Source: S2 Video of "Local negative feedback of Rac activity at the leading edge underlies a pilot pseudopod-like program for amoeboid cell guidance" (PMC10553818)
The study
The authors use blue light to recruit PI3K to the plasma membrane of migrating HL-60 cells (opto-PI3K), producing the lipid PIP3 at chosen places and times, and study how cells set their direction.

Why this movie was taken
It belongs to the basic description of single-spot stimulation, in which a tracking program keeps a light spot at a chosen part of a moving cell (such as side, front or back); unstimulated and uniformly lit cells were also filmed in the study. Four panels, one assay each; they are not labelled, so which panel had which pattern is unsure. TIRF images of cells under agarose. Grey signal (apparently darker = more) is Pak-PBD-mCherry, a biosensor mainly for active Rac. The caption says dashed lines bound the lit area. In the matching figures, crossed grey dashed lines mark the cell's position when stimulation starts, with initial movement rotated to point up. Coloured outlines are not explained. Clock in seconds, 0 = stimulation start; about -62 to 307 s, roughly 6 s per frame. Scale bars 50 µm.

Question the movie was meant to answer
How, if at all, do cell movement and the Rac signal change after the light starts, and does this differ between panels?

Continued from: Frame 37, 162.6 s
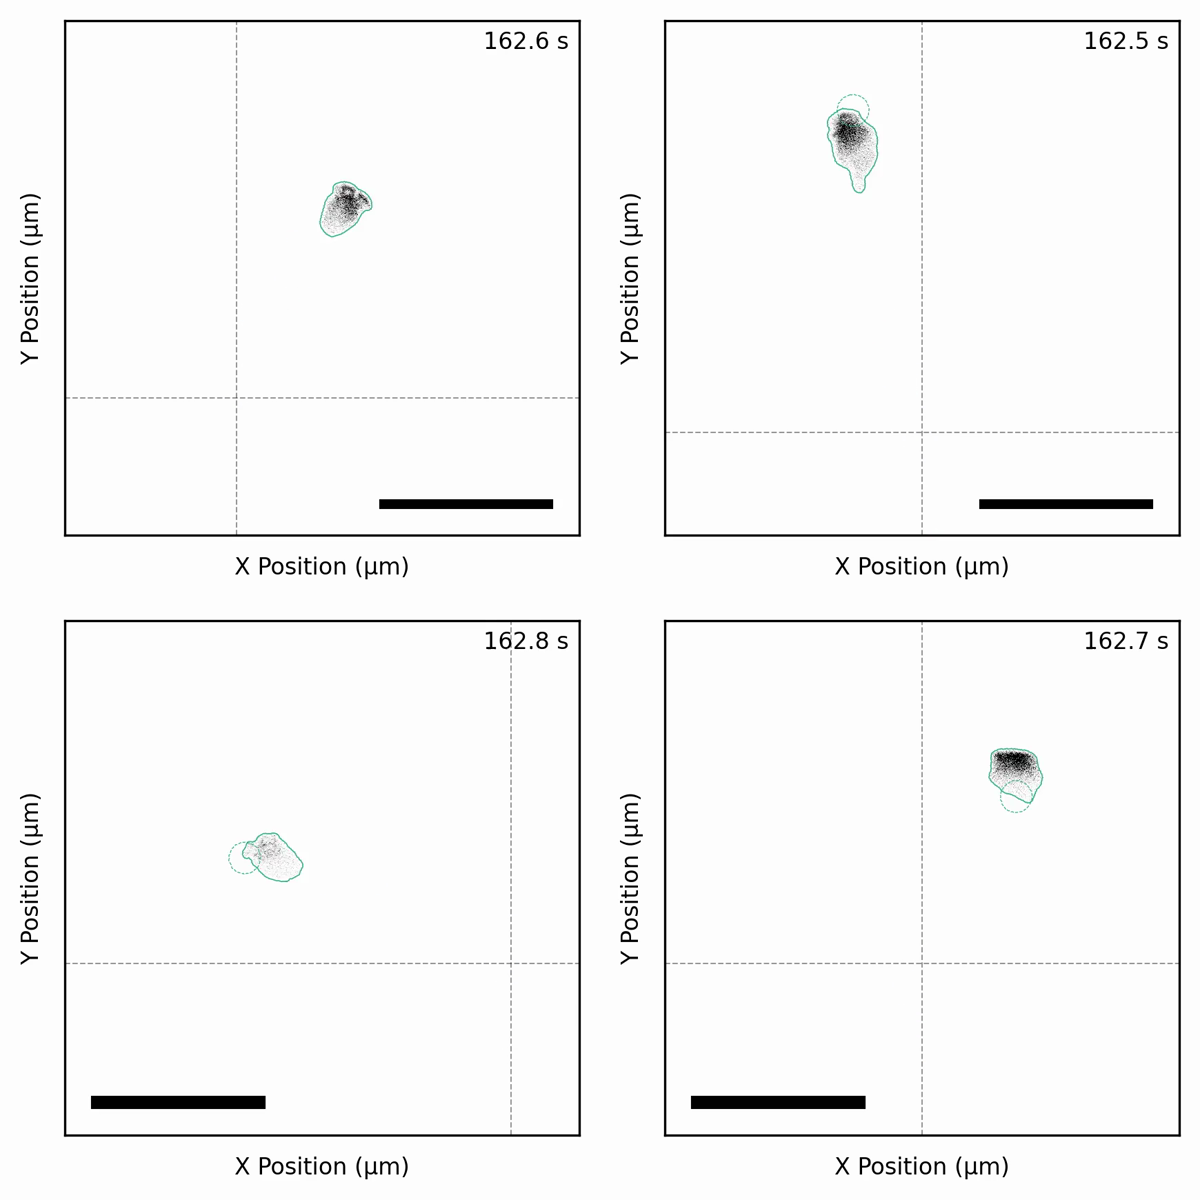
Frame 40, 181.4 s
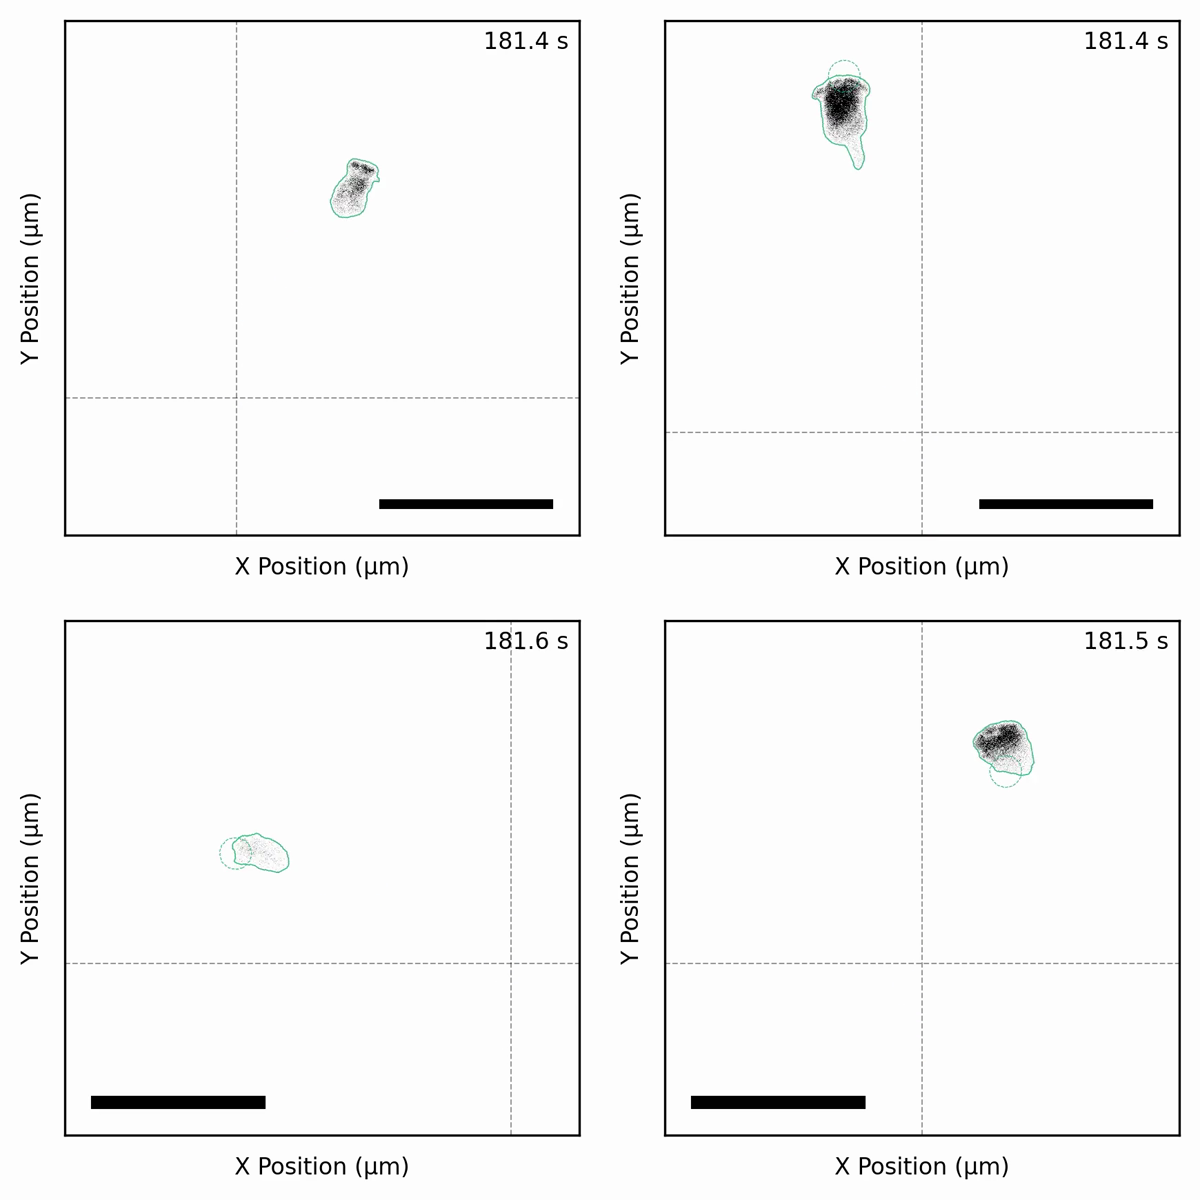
Front-directed PI3K again accompanies renewed Rac activity in the upper-right cell, reversing its latest dip. By 169 s active Rac strengthens toward one flank, then becomes a dense block, and by 181 s a separate edge band spans a hammer-shaped front about 16 µm wide. The block lies partly behind the spot, suggesting that feedback extends activity beyond the input. The front gains about 9 µm and the tail 6–7 (0.5 and 0.35 µm/s), drawing out a thin rear that probably remains adherent.

The rear-lit cell still resists reversal. Its front narrows, then throws out a Rac-rich corner and broadens as Rac tilts toward it, veering the cell while both ends advance about 8 µm. The lit rear shows no Rac focus.

The side-lit cell slows to about 0.2 µm/s: its rear retracts first and its faint Rac loses its bias toward the light at 169–175 s, then the bias returns as the front rebuilds inside the spot. Continued light thus preserves direction without sustaining pace or an unbroken Rac front.

The spotless cell loses its hook and extends a necked front, with edge Rac separated from an inner pool, another unprompted cycle.

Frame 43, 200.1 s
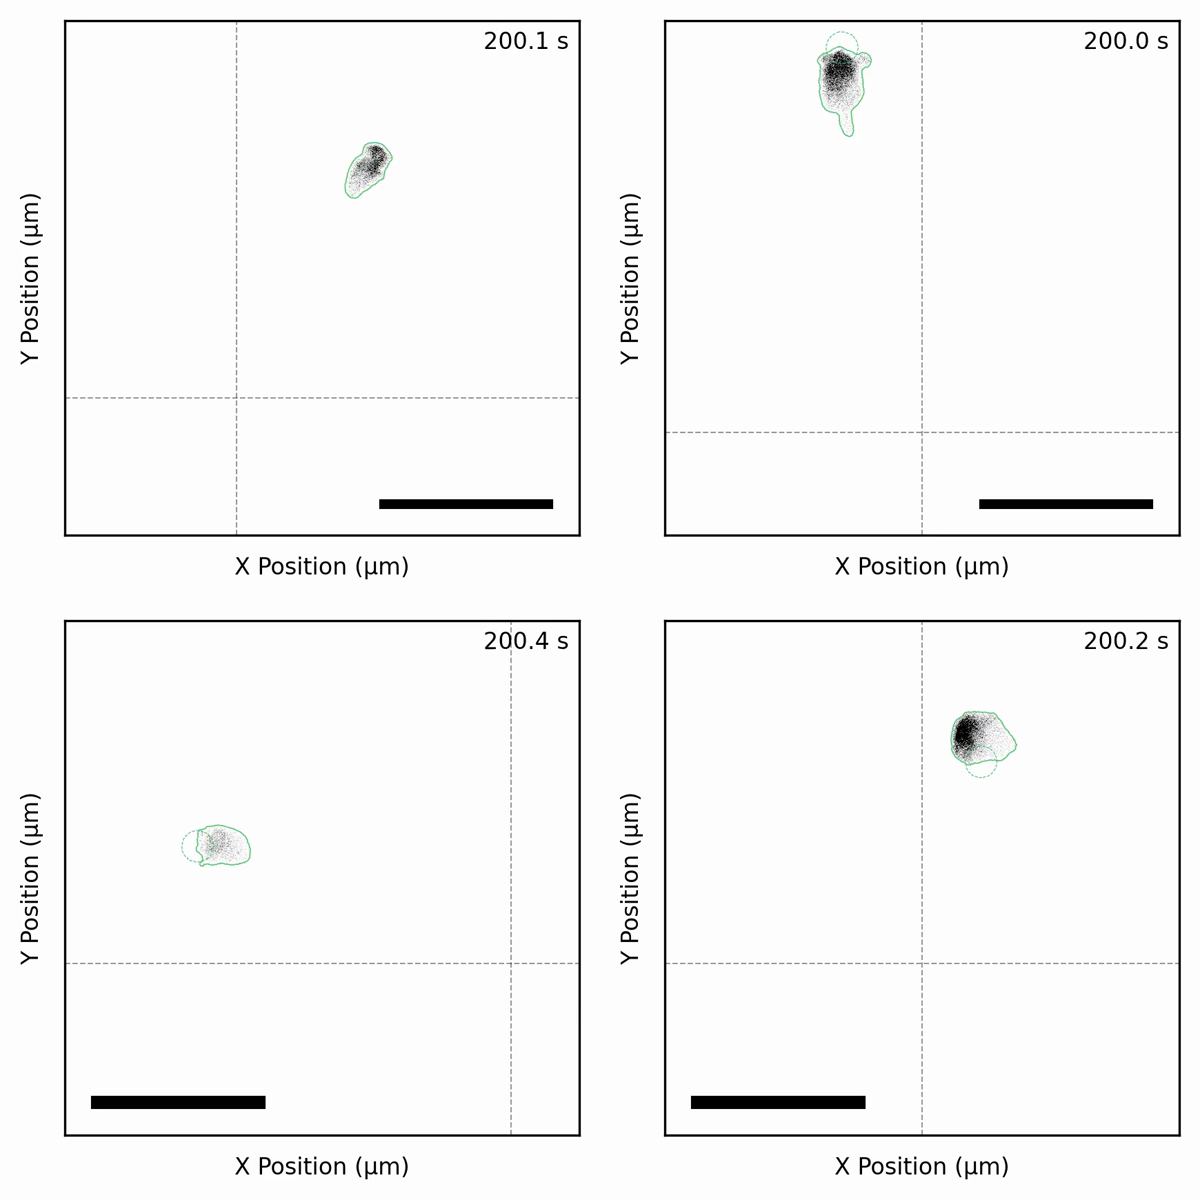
The rear-lit cell now swings its front toward one side, so its fixed polarity looks less absolute than I described. Active Rac breaks up at 188 s, then gathers by 200 s into one dense focus on the lateral edge. That edge advances about 6 µm, while the original leading edge gains only 3 and its small spike disappears. Its Rac-poor rear now points the opposite way, leaving the spot against a flank. The lit flank may bias this gradual turn, but Rac peaks beside the light rather than within it, and spontaneous veering remains possible.

The side-lit cell regains speed: both ends advance 10–11 µm toward its spot (0.55 µm/s) after its rear tapers and then rounds up. Its faint Rac becomes clearer just behind the ragged lit edge, so the slowdown was temporary.

The front-lit cell loses its hammer shape as its corners shrink and Rac consolidates centrally; its front gains 8 µm and its tail nearly 10. The spotless cell strengthens its edge Rac, then merges it with the inner pool.

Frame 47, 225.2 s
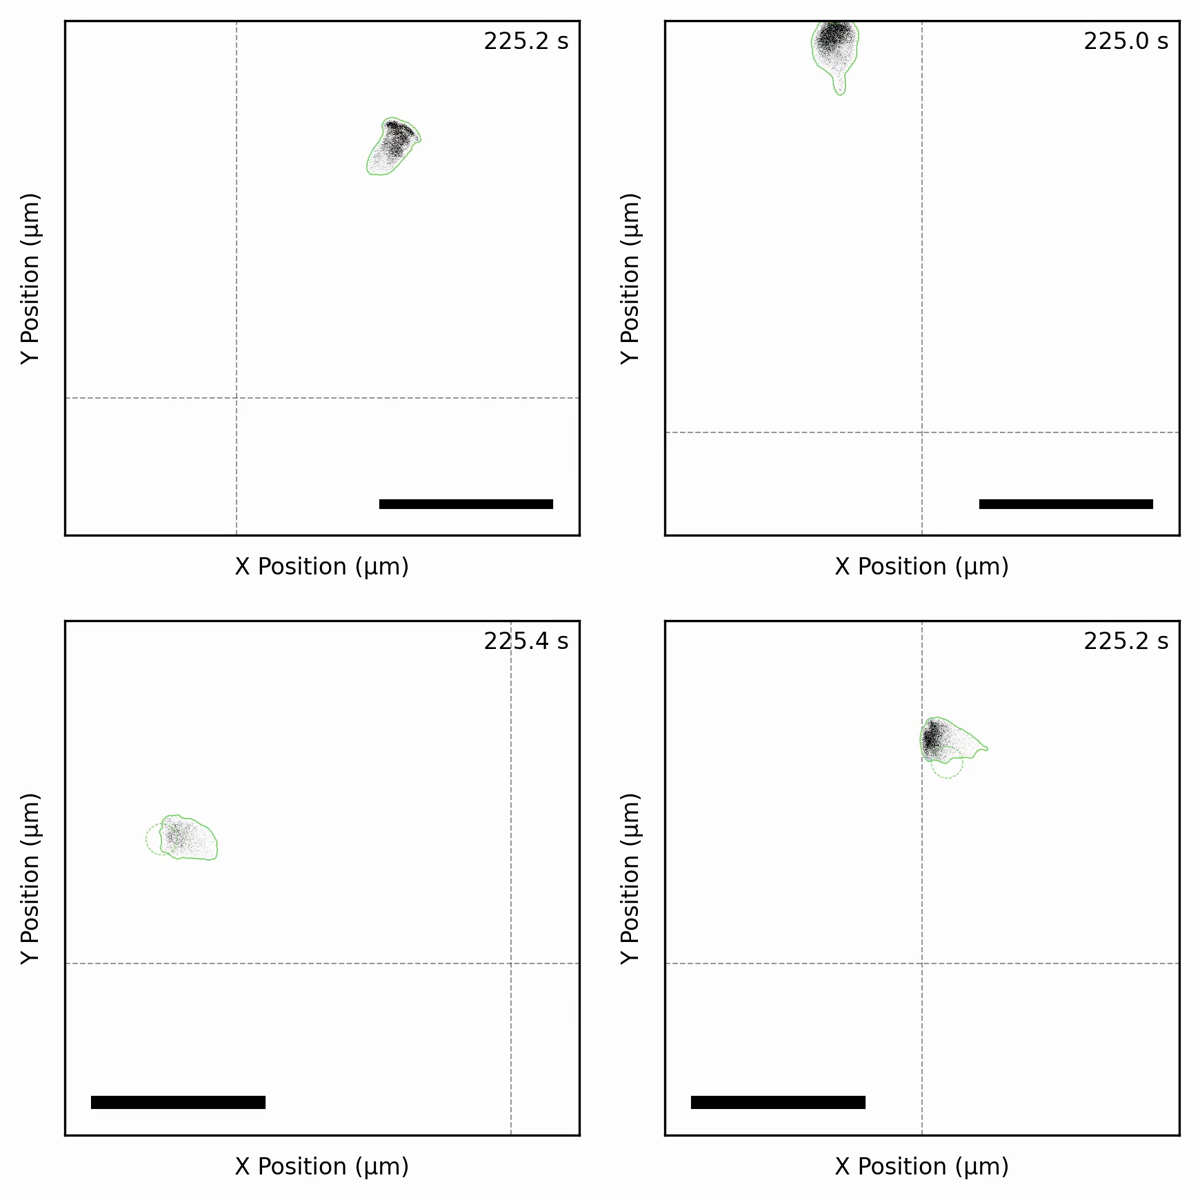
The cell first lit at its rear now crawls steadily along its new sideways course, so its turn has become a working repolarization for at least 25 s. Its Rac-rich front advances about 9 µm at a nearly even pace while the tail holds for 12 s, stretches, then retracts about 8 µm, probably as adhesion yields to myosin tension. Frontal Rac becomes weak and patchy by 219 s, then re-forms a band without the front pausing. The spot stays on the flank, which builds no Rac focus, so "rear-lit" no longer describes this cell. The spot has held the same direction from the cell's centre within about 2° since onset, so the input marks a fixed target direction and does not follow the rear.

The side-lit cell moves 10–11 µm further toward its spot, its faint Rac just behind the lit edge. The front-lit cell loses its side spikes and keeps a Rac-rich front, its tail advancing 12 µm, but its leading edge leaves the panel and cannot be judged.

The spotless cell separates an edge Rac band from its inner pool, then broadens that band across a flattened front, again without local input.

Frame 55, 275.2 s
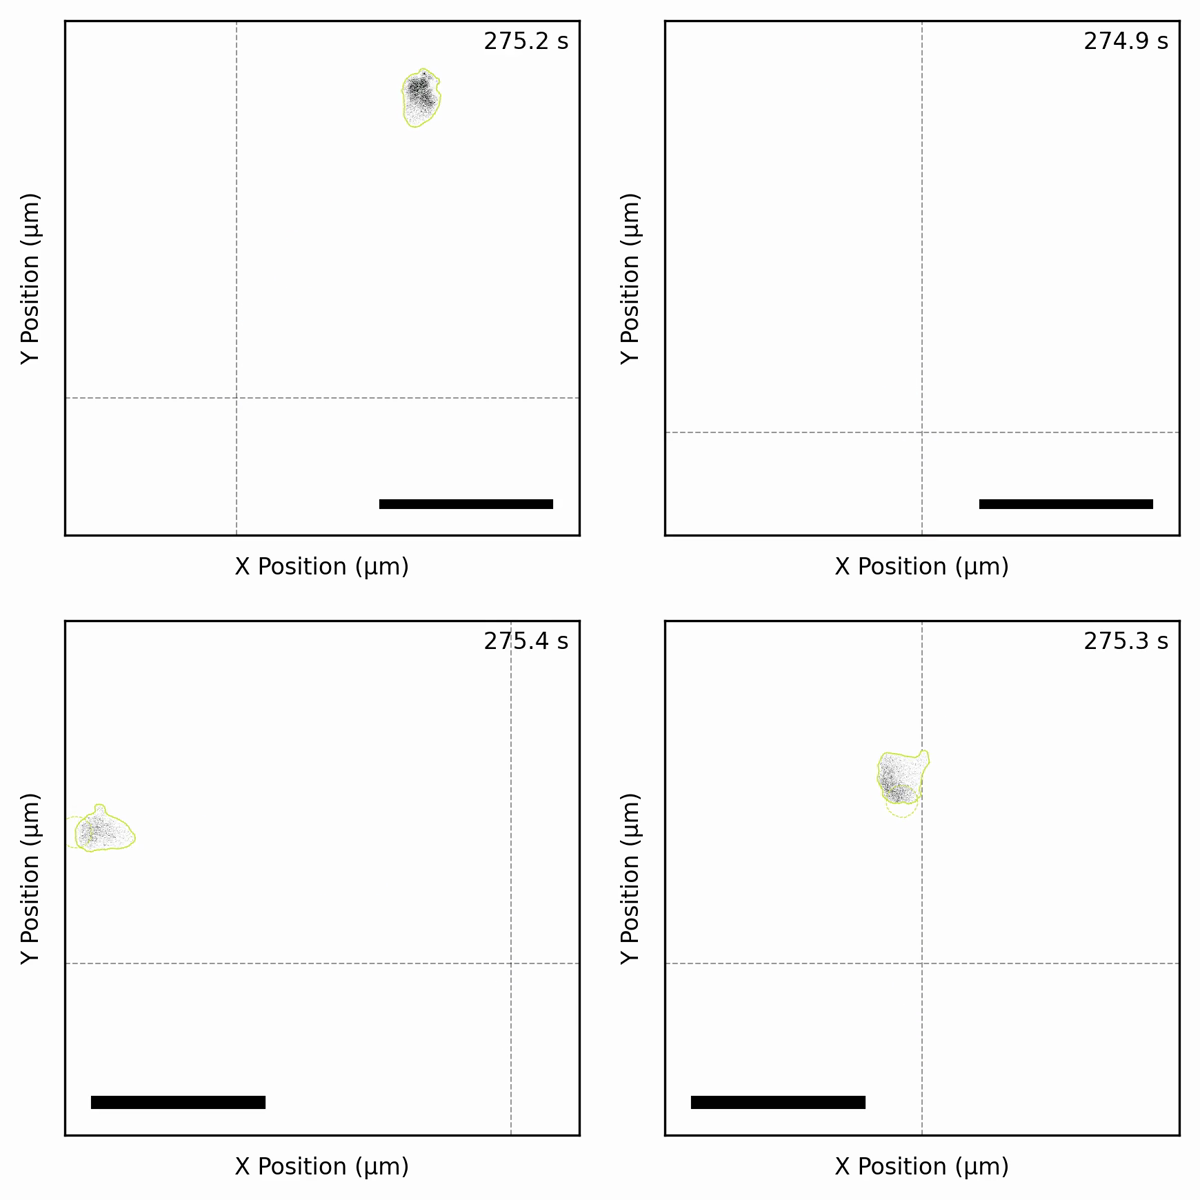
The rear-lit cell now completes most of a U-turn toward the light, so its sideways course was a stage of reversal. By 231 s a small protrusion breaks out of the flank within the spot, and the old tail is drawn in by 244 s, leaving a compact cell. Active Rac then spreads from the lateral edge toward the lit edge, matching the unlit side near 250 s and exceeding it by 262 s, as a new tail forms roughly opposite the spot. By 275 s the lit edge has advanced about 12 µm, and Rac, though much dimmer overall, reaches into the spot. PI3K input therefore probably steers by progressively biasing an existing front, rather than igniting a new one at a contractile rear. A spontaneous turn remains possible, but the match with the spot argues against it, and rear stimulation is reported to cause U-turns in other cells of this system [PMC12874148].

The side-lit cell keeps its lit heading, advancing about 24 µm (0.5 µm/s) with faint Rac and a small flank bud. The spotless cell moves about 15 µm while its Rac cycles between edge patches and an inner pool. The front-lit cell leaves its panel, its last tail tip visible at 262 s, ending its record.

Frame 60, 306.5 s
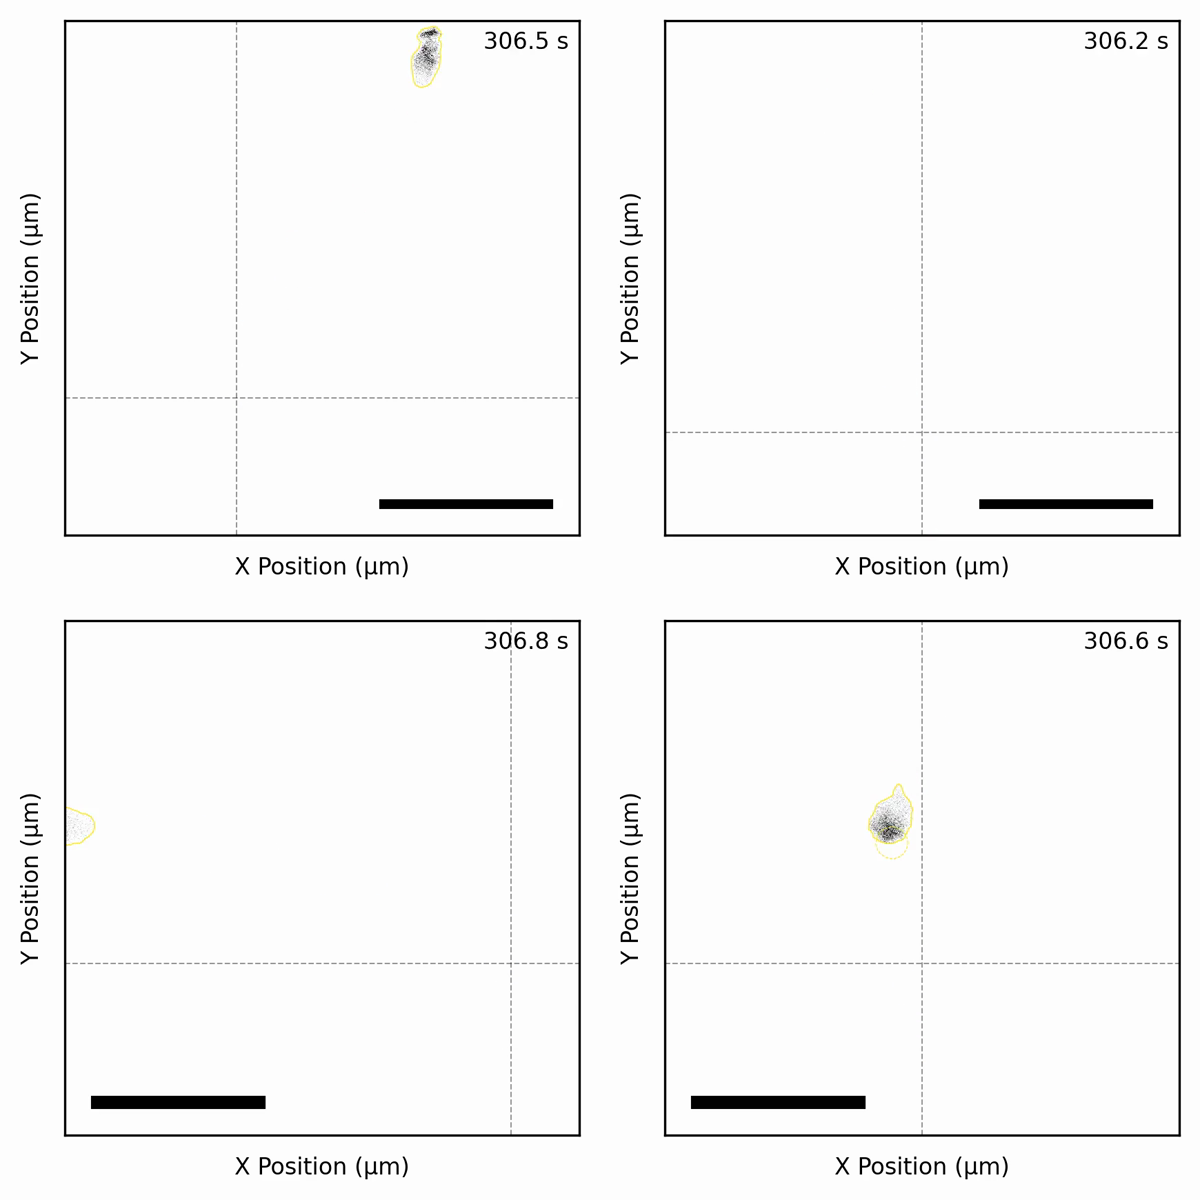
The rear-lit cell has now completed its reversal and rebuilt a full front–rear axis aligned with the light. By 281 s active Rac condenses from a diffuse patch into a band at the lit edge, then intensifies through 306 s, partly overlapping the spot. The opposite side becomes Rac-poor, and its horned corners collapse into one pointed tail. Lit front and new rear each advance about 10–11 µm (0.35 µm/s), back toward the starting mark. This supports gradual reorientation: PIP3-driven Rac feedback probably took over once the front had swung round to the input, while myosin reorganized the new rear. One cell cannot exclude a spontaneous turn.

The side-lit cell still holds its lit heading. Its leading edge exits the panel, and only its Rac-poor rear, which advances about 12 µm, can be judged. The spotless cell also moves 12 µm, continuing its course, as edge Rac merges with the inner pool by 294 s and then separates again. Cycling thus needs no local light, whereas the stimulated cells end up aligned with their spots.

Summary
These cells keep one dominant front, where active Rac probably drives actin protrusion, and a Rac-poor rear that myosin probably pulls in. Before light (-62 to 0 s), all four migrate at roughly 0.3–0.4 µm/s with gaps and bursts, while their fronts split, fade and re-form. Each spot then follows its cell but keeps one fixed laboratory direction. The front-lit cell (upper right) roughly triples its Rac signal by 31 s and keeps its heading until it leaves the panel near 262 s, although Rac repeatedly dips. The side-lit cell (lower left) turns toward its spot by 44 s and holds that course to the end.

The rear-lit cell (lower right) loses about half its Rac signal by 25 s, recovers by 44 s, veers about 50° by 100 s and returns to its old course by 138 s. Its Rac-rich front then swings the other way by 200 s, completes most of a U-turn by 275 s and faces the spot by 306 s. PIP3 probably biases existing Rac feedback rather than overriding polarity at once. The spotless cell (upper left) veers and cycles Rac throughout.

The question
The movie answers this partly. Yes, responses differ between panels: side light is followed by a turn within about 45 s (31–44 s frames), front light by a kept heading and stronger Rac (31 s), and rear light by resistance (162 s), then reversal after more than three minutes (200–306 s). Rac supports this in the front-lit cell, more weakly in the side-lit cell, whose faint signal swings to the lit end by 38–50 s and mostly stays there, and late in the rear-lit cell. Mean speed rises in the two cells that soon aligned with their spots (about 0.37 to 0.5 µm/s front-lit, 0.3 to 0.46 side-lit) but hardly in the rear-lit or spotless cell (both about 0.35 to 0.38). With one cell per pattern, spontaneous turns and speed changes cannot be excluded. The spotless cell shows no Rac rise 15–40 s after onset, so it is probably unstimulated rather than uniformly lit.

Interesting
1. The rear-lit cell turns by swinging its existing front around; no Rac focus appears in its lit rear beforehand. In related cells, polarized neutrophils often steer their original front through a U-turn, and RhoA and myosin II make strong rears refractory to receptor input [PMC8595366]. Confidence is moderate, from one cell. Test: repeat rear stimulation with a RhoA or myosin reporter, and with ROCK inhibited.

2. Rac dips and recovers in the front-lit cell under constant light (dips near 56, 100 and 162 s; recoveries near 69, 112 and 181 s) without matching slow-downs. Local negative feedback on Rac, inferred from this system [PMC12874148], could contribute. But relative fluctuations (about 18%) barely exceed the spotless cell's (14%), so this may be ordinary front cycling. Confidence is moderate for the fluctuations, low for a light-driven cause, because membrane contact affects TIRF. Test: image Rac, PIP3 and a membrane marker together in many cells.

3. Tails thin, hold and then retract abruptly (about 10 µm in one 6-s interval before light; 7 µm near 112 s), even beside or inside the light (162 s). Adhesion may store tension until it fails, largely independently of local PI3K. Confidence is moderate for the pattern, low for the cause. Test: vary integrin ligand density or myosin activity while imaging faster.

